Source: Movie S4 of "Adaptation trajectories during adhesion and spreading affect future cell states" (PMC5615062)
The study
The authors seed human mesenchymal stem cells (hMSCs, bought from Lonza, used up to passage 6) on polyacrylamide gels coated with collagen or fibrin, or on gels made of collagen or fibrin themselves. They follow cell shape over the first 24 h and compare the substrates.

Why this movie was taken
It is one of four live-imaging movies, one per substrate; this one shows hMSCs on a fibrin gel (2 mg/mL, stiffness below 1 kPa). Cells were seeded sparsely (about 1250 per square cm) so that single cells could be watched. There is one panel. Imaging is phase contrast on an IncuCyte system, with no fluorescent marker described for this movie. Frames are 2 min apart; the printed clock, read as hours:minutes, runs from 00:00 to 11:58. How soon after seeding the clock starts is not stated. No scale bar is visible and the pixel size is not given.

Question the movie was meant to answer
How do the shape and area of hMSCs on a fibrin gel change over about 12 h, and does the gel around them change?

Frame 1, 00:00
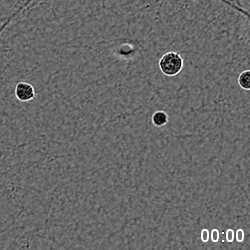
Human mesenchymal stem cells are adherent stromal cells that round up when detached and must rebuild their adhesions after seeding. Here they sit on fibrin, the fibrous protein of blood clots. From other work, such cells bind fibrin through integrins, mainly αvβ3 and α5β1; actin polymerisation then pushes protrusions outward, while myosin II pulls on the adhesions and loads the fibres. A gel below 1 kPa offers little resistance at small strain, but fibrin stiffens when stretched and its fibres can be pulled into line, so a cell may remodel the surface it is testing. The movie asks whether cells spread on so soft a network, in what shape, and whether the gel moves with them.

At clock zero the four cells are still rounded, each a compact body with a sharp phase halo, as expected of tall cells with little contact area. They differ in size, perhaps reflecting the mixed volumes of a cultured population. The largest has a slightly knobbly margin and the leftmost is a little angular with a small corner projection, possibly blebs or first protrusions; one frame cannot tell. The gel shows a fine, faintly fibrous texture with no fibres converging on any cell, so there is no visible sign of traction yet.

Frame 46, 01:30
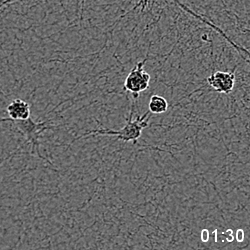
The cells enter adhesion at very different rates, and the quickest flatten within minutes. The small round cell of the first frame starts losing its halo at 00:04 and is flat and spiky by 00:08. By then two more rounded cells have settled from the medium: one between it and the largest cell, which stays rounded and is the small cell from here on, and one beside the left cell, which flattens by 00:14 into a faint profile. Soft fibrin therefore does not by itself delay spreading; the cells probably differ in adhesion or cortical tension. By 01:16 the spread cell extends a long thin process, probably actin-driven growth along fibres.

The largest cell is smooth at 00:16 but blebbing by 00:30, as is the right cell, while the left cell blebs on and off from 00:08. Such blebs usually mean myosin pressure lifting membrane off the cortex, and freshly seeded mesenchymal precursors commonly show them (PMC4773234); early apoptosis is less likely, since no cell fragments.

Fibre strands now run between cells, and the small cell draws slightly closer to the spread one. The fibre texture across the field also stretches by about 4% between 00:20 and 01:30 along the axis through the spread and largest cells. The gel is therefore already deforming, probably pulled by cells outside the field, although swelling could contribute.

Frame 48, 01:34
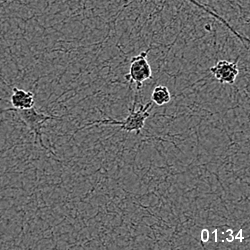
The rounded cells are still reshaping their cortex within minutes, but spreading barely advances. The largest cell carries big blebs on its flank at 01:32. By 01:34 its body is smoother and more oval, which probably means actin and myosin have rebuilt the cortex under those blebs and pulled them in. Blebs in other cells typically retract within a minute or two, so 2 min sampling cannot follow each one. By contrast, the knobs at its upper and lower ends persist through all three frames, the upper one in line with a fibre. They may be protrusions anchored to fibrin rather than free blebs.

The small round cell goes from nearly smooth to knobbly, so its earlier smoothing was temporary. The right cell stays heavily blebbed, and the spread cell keeps its spikes and long process. The cells and fibres move together, a stage or gel shift, with no clear change in spacing and so no new evidence of traction.

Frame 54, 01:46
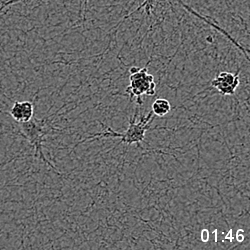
The rounded cells are cycling through cortical failure and repair rather than progressing to spreading. The largest cell, oval at 01:34, throws out large flank blebs at 01:38 to 01:40, is mostly smooth again by 01:44, then blebs around most of its margin at 01:46. Probably myosin tension repeatedly ruptures or detaches weak cortex, and new actin repairs it within minutes. Apoptosis remains unlikely, since this cell recovers each time. Its lower projection lasts throughout, in line with a fibre, supporting anchorage; the upper knob changes shape and position, so my earlier suggestion that it too was anchored is weakened.

The small cell alternates between knobbly and smooth, while the right cell blebs continuously, so the cells are not in step.

The spread cell keeps its spikes, and its long process now shows a clearer fork near the base, perhaps a new branch exploring another fibre. Cell spacing is unchanged, but the fibre texture keeps stretching, by about 5% since 00:20 along the axis through the spread and largest cells. A field shift reveals strands converging at the upper edge along that axis, so another contractile cell just outside the field is probably pulling the gel.

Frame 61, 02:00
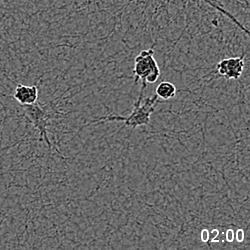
The rounded cells remain trapped in contractile blebbing, while the spread cell beneath them reorganises its protrusions. The largest cell keeps separate blebs until about 01:56, is more oval by 01:58 with one large bleb at its lower end, and by 02:00 has a broad bulge along one flank ending in a rounded lobe. Cortical detachment has perhaps spread sideways, so one large bleb replaces many small ones, although 2 min sampling cannot show whether it travelled. The small cell turns knobbly from 01:50, then smooths again; the left and right cells keep blebbing.

The spread cell's process loses its fork and becomes a single strand, so the branch I suggested was short-lived, probably retracted or drawn into line. An upward spike now nearly meets the largest cell's lower projection, perhaps along a shared fibrin fibre; phase contrast cannot show contact. Cell spacing stays essentially unchanged despite the field shift, so this alignment has not yet pulled the cells together.

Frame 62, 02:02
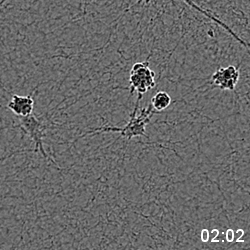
The largest cell has replaced its one broad bulge with many small blebs in a single 2 min interval, so the cortex under the bulge was probably rebuilt and myosin drew it in while pressure escaped at other weak points. At 02:02 its flank is beaded with separate blebs and a wider, crescent-shaped one caps its upper end. The bulge therefore looks like one extreme of the ongoing bleb cycle, not a lasting change of polarity or the start of a lamella.

The two lower projections keep their place through this turnover, as expected of adhesions to fibrin. The small upper knob, in line with a strand, also persists, which slightly revives the idea that it is anchored. The small cell loses a bleb on one side and shows one on the other; the left and right cells stay knobbly.

The spread cell keeps its spikes and process. Cells and fibres shift together with unchanged spacing, so there is no new sign of traction.

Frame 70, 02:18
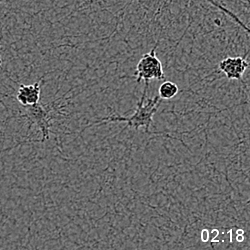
The largest cell is shifting from blebbing all around toward a smoother body held at a few points, perhaps an early step toward spreading. Its beaded flank is mostly smooth by 02:04, blebs then cluster at its upper end around 02:08 to 02:10, and by 02:18 that end has narrowed to a tapered projection in line with a fibre. Actin growth or tension on a fibrin adhesion could each draw it out. The lower-left projection persists and one now marks the lower-right corner. However, the lower central knob has thinned to a fine strand, so my claim that both lower projections were stably anchored was too strong.

The flat cell beside the left cell loses its longer tail from about 02:08, leaving a short stub and a pale strand beyond. This suggests retraction from a fibre.

The small cell turns knobbly, then smooths, while the left and right cells stay irregular. Spacing between neighbours is unchanged, yet the fibre texture has now stretched by about 7% since 00:20 along the axis through the spread and largest cells. The gel is thus under a broad pull, more probably from cells outside the field than from these blebbing ones.

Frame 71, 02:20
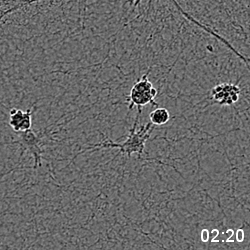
The largest cell has rounded up again between its attachments, so my suggestion that its smoother, tapered shape was an early step toward spreading now looks premature. At 02:18 its right flank ran nearly straight from the upper projection to the lower-right corner, as if the cortex were stretched between two holdfasts. By 02:20 the body is rounder, a large bleb sits on that flank, and the lower-right corner has become a thin, beaded strand reaching toward the small cell. Probably myosin tension pulled the cortex inward while the tips stayed fixed to fibrin, leaving tether-like projections; renewed outgrowth could look similar. The upper projection also persists, supporting anchorage there.

The small cell gains a little bleb on one side. The right cell's lumps separate into distinct blebs, and the left cell bears a prominent corner bleb, so all four still favour contraction over spreading. Spacing across the shifted field is unchanged in this single 2 min step, which is too short to show the gel's slow stretch.

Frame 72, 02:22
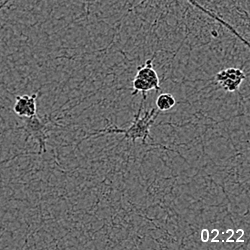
The largest cell has swung back from round to angular within 2 min while its holdfasts stayed put, so it is oscillating between fixed points on the fibrin rather than advancing. The flank bleb of 02:20 is gone and that flank again runs nearly straight to the lower-right corner, which has thickened where the beaded strand had its root; the strand beyond is fainter. Probably the cortex was rebuilt under the bleb and cytoplasm was pushed back toward the old attachment, although fresh actin growth there would look similar.

The upper projection keeps its place relative to the gel but now ends in rounded lobes, with smaller blebs beside it, and the lower-left side bulges. Pressure has therefore probably moved to other weak cortex.

The small cell loses its side bleb, the left cell's corner bleb shrinks, and the right cell's blebs regroup, while the spread cell is unchanged. Cell spacing holds through the field shift, so this one swing adds no visible pull of its own on the slowly stretching gel.

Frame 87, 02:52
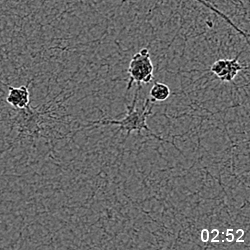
The rounded cells still favour contraction over spreading after another 30 min, although some edges are becoming pointed as well as blebbed. The largest cell throws large blebs from its right flank at 02:32, smooths that flank by 02:48 and blebs at its lower-right corner at 02:52. Its upper projection breaks into small knobs at 02:36, then returns as a round lobe, so I leaned too heavily on it as a fixed holdfast. The lower-left projection lasts and looks longer, supporting anchorage there. A beaded strand toward the small cell is prominent at 02:42, then shrinks.

The right cell now bears thin spikes among its blebs, in line with strands radiating around it. Actin protrusions are probably gripping fibrin, and traction may have aligned those fibres, though focus could also reveal them.

The flat cell beside the left one loses its tail stub and defined body after about 02:36, through thinning, retraction or focal drift, while nearby fibres remain visible. Spacing between neighbours barely changes. The gel's stretch along the axis through the spread and largest cells is slowing, at about 8% since 00:20.

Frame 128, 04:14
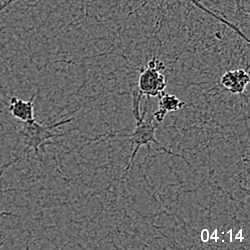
The cells are moving from bleb-dominated probing to more persistent, polarised attachment, though still unevenly. The small cell, round at 02:52, is angular by 02:56 and by 03:06 has beaded arms toward the largest cell, the spread cell and open gel. These arms keep their directions to 04:14, so actin and adhesions have probably anchored them to fibrin while contraction keeps the rest compact and blebbing.

The spread cell drops its long process by 03:06, leaving a faint strand and knot, perhaps membrane residue or bundled fibrin. From 03:20 it lengthens a new process on its lower side, consistent with losing one adhesion site and growing from another.

The flat cell beside the left one regains a clear body by 03:46 and extends long processes by 04:00, so its earlier fading was not lasting loss.

The right cell loses its spikes and returns to blebbing. The largest cell keeps a shifting tuft of knobs. The gel's stretch changes direction: it levels off near 9% along the axis through the spread and largest cells, and reaches about 4% along the line between the left and right cells, which have themselves moved about 5% apart since 00:46. These two are thus carried outward with the gel, not pulled together.

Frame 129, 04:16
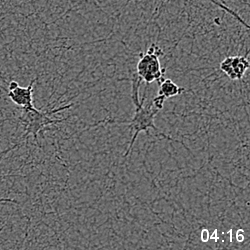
The cells' adhesive arms outlast the blebs between them, which supports two separate systems: fast cortical turnover in the body and slower, probably fibrin-anchored protrusions. The largest cell loses the bleb cluster on its right flank within 2 min and becomes a smoother, longer oval, with dark lobes now at its lower end. Actin and myosin have probably rebuilt the flank cortex and drawn it in, pushing pressure toward that end. A small knob stays just outside the smoothed flank, perhaps a tethered bleb or a protrusion held on a fibre, while the upper tuft rearranges but remains.

The small cell smooths between its three beaded arms, which hold their directions. The right cell turns more angular, with straighter lower edges, as if stretched between contacts, though it has been angular before without spreading. The left cell's corner bleb swells, and a dark strand toward its flat neighbour is clearer, probably a contact between the two cells.

The spread cell is unchanged, and spacing holds through the field shift, so no new gel deformation is visible in this step.

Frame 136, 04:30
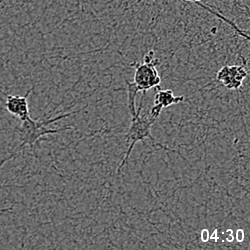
The cells divide further into two behaviours: spread cells invest in long processes, while rounded cells keep recycling cortex around a few lasting arms. The spread cell's lower process is modestly longer by 04:30, with its upward spikes still in place, so actin growth along fibrin probably continues at that site.

The small cell, nearly smooth at 04:16, turns knobbly by 04:24. Its outer arm becomes thicker and slightly longer, and the arm toward the spread cell keeps its direction. This again supports anchorage independent of the bleb cycle, although cytoplasm pressed into the arms could also thicken them.

The largest cell's long oval was brief: it bulges on its left at 04:24, on its right at 04:26, then rounds up. Short spikes now mark its underside, perhaps new actin contacts. The right cell loses its straight edges, so that stretching did not last, and the left cell's corner bleb disappears.

Cell spacing holds through the field shift, showing no net gel contraction.

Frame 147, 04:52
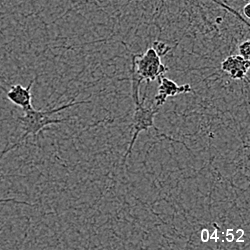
The spread cells keep building protrusions along the fibrin. The central one lengthens its upward left-hand process, which by 04:52 reaches past the middle of the largest cell, while its lower process has stalled. Growth has therefore probably shifted to another fibre rather than staying at the lower site, as I implied before. The faint profile beside the left cell broadens between its long processes, perhaps as lamella fills the gap between two anchored arms.

The largest cell throws big blebs at its lower end at 04:38, then by 04:52 is pear-shaped with a tapered top and spikes along its lower margin. Its tuft now sits off to one side, so it is a shifting cluster rather than a fixed holdfast. The small cell's three arms persist.

A rounded, knobbly cell appears against the right cell between 04:48 and 04:52. Drift from the medium is likelier than traction at that speed, since spacing between the established cells is unchanged.

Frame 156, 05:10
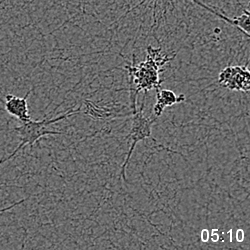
The largest cell is back in intense blebbing but is also building a broader set of protrusions. Its pear shape is gone by 04:56, and small blebs cover the body from then to 05:10, so the taper was brief. Meanwhile its upper tuft opens into branched, beaded arms and a new arm crosses the spread cell's upward process. Actin is probably pushing these out along fibrin, although cytoplasm squeezed from the contracting body could also fill them. The fibrin beyond the tuft has begun to move toward this cell, shortening the nearby gel by about 3% since 04:10, so its arms probably now transmit traction. The small cell keeps its three arms through continued surface remodelling.

The spread cell's lower process lengthens modestly and kinks at its tip, so what I called stalling was only a pause. The right cell's newcomer is no longer distinct by 04:56; whether it left or joined the now longer blebbing mass is unclear. Another newcomer, at the field edge beyond the right cell, is rounded at 04:54 and flat by about 05:10, so quick spreading is still possible here.

The wavy bundle between the spread cells changes position within minutes, so it is more likely loose drifting material than gel buckling.

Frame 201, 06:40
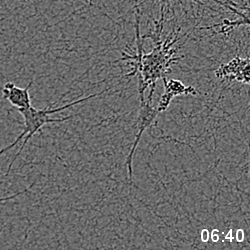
The largest cell is now making the transition from contractile blebbing to spreading, which it began and abandoned several times before. Its upper tuft becomes a fan of straighter arms by 05:56, a second fan grows on the opposite flank by 06:10, and by 06:40 the body is broader, with its phase halo largely lost, so it is flatter. Probably actin-rich arms gripped fibrin first and the body then flattened between them, as adhesion came to outweigh cortical tension; blebs could have supplied some of the membrane. Fibrin within about two rounded-cell diameters is drawn in at the same time, shortening by about 7% since 04:10 along the axis through the spread cell, most of it beyond the upper fan, while the field as a whole barely changes along that axis. The arms therefore carry real traction.

The small cell lengthens its beaded arm toward the spread cell but keeps a compact body. The right cell tapers toward it with a weaker halo, while a rounded cell lies against its margin at 06:28 without spreading. The spread cells become narrower and more polarised: the central one sends its upward process well past the largest cell, and the left cell's flat neighbour extends its long process and adds another below. A dark-edged neck joins that neighbour to the left cell, probably a contact between the two.

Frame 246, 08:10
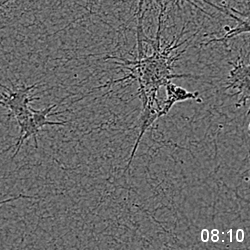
The flat cell beside the left one divides. After 06:40 it shortens its long processes and is compact by 07:24. It rounds up with thin fibres still radiating out, and from 07:40 a dark central bar, like a metaphase plate, crosses it. At 07:48 the bar appears doubled, at 07:50 the cell pinches, and by 07:52 it is two small haloed bodies. This sequence fits anaphase and cytokinesis far better than blebbing, although nothing labels the chromosomes. By 08:04 to 08:10 the bodies have flattened into a low, spiky patch. In other cells daughters respread along retraction fibres (PMC7614879), which probably helped here; however, this cell also flattened within about 10 min of first landing, so quick spreading may simply be its nature.

Meanwhile the left and right rounded cells follow the largest into spreading, losing their halos and sending out radial arms; the rounded cell against the right one moves off by 07:16. The largest cell lengthens its left arms and adds a straight one toward the right cell. The small cell stays compact.

The fibrin between the left group and the largest cell narrows by about 5% across the line joining them, as expected of fibres pulled straight between contractile cells.

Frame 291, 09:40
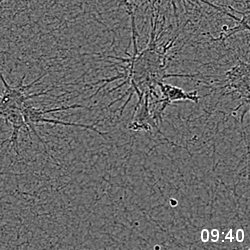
The cells are redistributing their adhesions: new arms extend along the fibrin while older ones are given up. The left cell and the low patch beside it spread into one broad, star-shaped area whose borders I cannot separate. By about 08:56 the patch has sent a long arm toward the central cells, and it is longer still at 09:40. If the patch is the daughters, they resumed outgrowth within about an hour of division.

The largest and right cells keep flattening, and the largest adds arms on its lower-left side. Its body, arms excluded, now covers roughly twice the area it had when rounded. The spread cell's lower process shortens through 09:10 to 09:32 and is gone by 09:40, probably because its distal adhesions released; the clump at that edge is only passing debris.

The small cell's outer arm fluctuates in length but holds its direction, apart from moments when drifting material overlaps its tip (08:56, 09:10). It therefore still looks anchored, yet the body stays compact, so one or two arms may not be enough to overcome cortical tension.

The gel remains stretched along the line between the left and right cells, by between 9 and 10% since 00:20.

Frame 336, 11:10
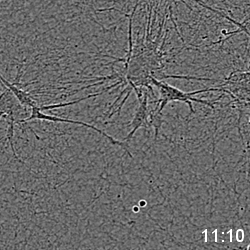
The small cell finally leaves its compact, blebbing state and polarises, as its outer end changes from one arm into several lasting ones. That end forks by 10:10, and by 10:40 the upper branch reaches the right cell's margin; by 11:10 the body is flatter and stretched, with another short arm underneath. Probably several actin-driven arms together gripped fibrin firmly enough to balance cortical tension, which the single outer arm had not.

The left group separates into different shapes. By 10:26 one cell is a narrow, dark spindle that has lost many radial arms, while a low, pale cell beside it keeps branched arms. The spindle's long lower arm keeps growing, meets the spread cell's lower process around 10:40, then extends past it. That process had regrown from 10:10, so its loss was temporary.

The largest cell's arms lengthen toward its neighbours amid parallel strands. The gel near it shortens again, by about 3% since 09:40 along the axis through the spread cell, so traction has probably aligned fibrin there, although phase contrast cannot separate fibres from fine arms.

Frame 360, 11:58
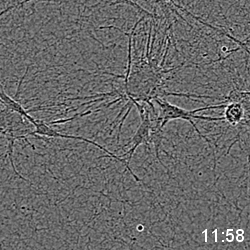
The cells now extend selected arms rather than spreading in all directions. The small cell's curved upper branch straightens toward the right cell as a second arm lengthens below it, and its short underside arm grows steadily into a long, thin one. Actin growth along fibrin, with tension between firm adhesions, would explain both straightening and extension.

The left spindle's long arm advances further past the spread cell's process and has a thicker tip by 11:50. The swelling at its base shifts toward that arm around 11:30 to 11:42, perhaps cytoplasm or the cell body being pulled forward, a possible early sign of migration. The low, pale cell beside the spindle keeps its branched arms.

The knobbly rounded cell seen from 11:34 changes place between frames, so it is probably drifting, unattached or dying, and its final overlap with the small cell's arms is not proof of contact.

Over 12 h, then, rounded, blebbing cells became flat, branched or spindle-shaped. The gel changed too: its fibres were stretched by about 10% along the line between the left and right cells, and drawn toward the largest cell once its arms spread.

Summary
Rounded hMSCs probably balance myosin-driven cortical tension against integrin adhesion to fibrin, and flatten once lasting actin-rich arms hold the fibres. At 00:00 four cells were compact, and two more had settled by 00:04. One original cell was flat by 00:08 and one newcomer by 00:14, while the others blebbed and recovered within minutes, a cycle the largest kept up beyond 05:10. Some arms outlasted individual blebs (small cell, 03:06 to 05:10), but several apparent holdfasts proved temporary. The largest cell opened fans of arms from 05:56 and was flatter by 06:40; the left and right cells followed by 08:10, and the small cell polarised between 10:10 and 11:10. The flat newcomer divided at about 07:50. Later, cells extended some arms and retracted others, and one cell of the left group became a spindle. By 11:58 the central cells were flat and branched, with arms reaching toward neighbours. The fibrin was stretched across the field in the first hours, then drawn toward the largest cell as it spread. The molecular mechanism is inferred; phase contrast shows only shape and fibre texture.

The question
The movie answers the shape question clearly and the area question partly. Rounded, blebbing cells (00:00, 02:02) passed through arm-bearing intermediates (04:14, 05:10) to flat, branched or spindle shapes (11:58), at different times. The largest cell's body, arms excluded, grew roughly two- to threefold in area, but faint margins, overlapping cells, division and no scale prevent reliable values for all cells. The gel does change. Tracked fibre texture stretches by about 9% by 03:20 along the axis through the spread and largest cells, and by about 10% by 11:10 along the line between the left and right cells, which move apart. Cells outside the field probably cause this; swelling could add to it. From about 04:10 the fibrin near the largest cell shortens, by about 7% by 06:40, and from 06:40 the strip between it and the left group narrows. In the paper's bead movie on fibrin (Movie S7), most beads also move toward the cell, and in other work hMSCs displace fibrin hundreds of micrometres away (PMC2711623). One field cannot show that fibrin itself caused this behaviour: in the sister movies a cell on a collagen gel also stays rounded for about 10 h before sending out arms, whereas one on collagen-coated polyacrylamide flattens as a disc within 40 min.

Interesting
First, neighbouring cells either flattened within minutes or blebbed for hours and then spread arms-first, pulling fibrin inward as they did. Anchored arms may let adhesion overcome cortical tension. The sequence is fairly certain in the largest cell, the cause uncertain. Image actin, membrane and paxillin every few seconds, and inhibit ROCK or block αvβ3 and α5β1 at different stages.

Second, the daughters re-spread within about 15 to 20 min of furrowing. Retraction fibres visible at 07:40 could preserve adhesion sites, as in other cells (PMC7614879). However, the mother had flattened within about 10 min of landing, without such fibres, so memory is not required. Division is nearly certain, the memory tentative. Combine a histone reporter with labelled membrane and active integrin, and cut the retraction fibres by laser before cytokinesis.

Third, arms often point toward neighbours, including the small cell's branch toward the right cell and the strands between the left group and the largest cell, where the gel also narrows. Aligned, stiffened fibrin could guide the arms; chance or soluble cues could too, so confidence is moderate for alignment and low for guidance. Track fluorescent fibrin with embedded beads, compare arm directions with isolated cells, and cut the fibres between pairs.

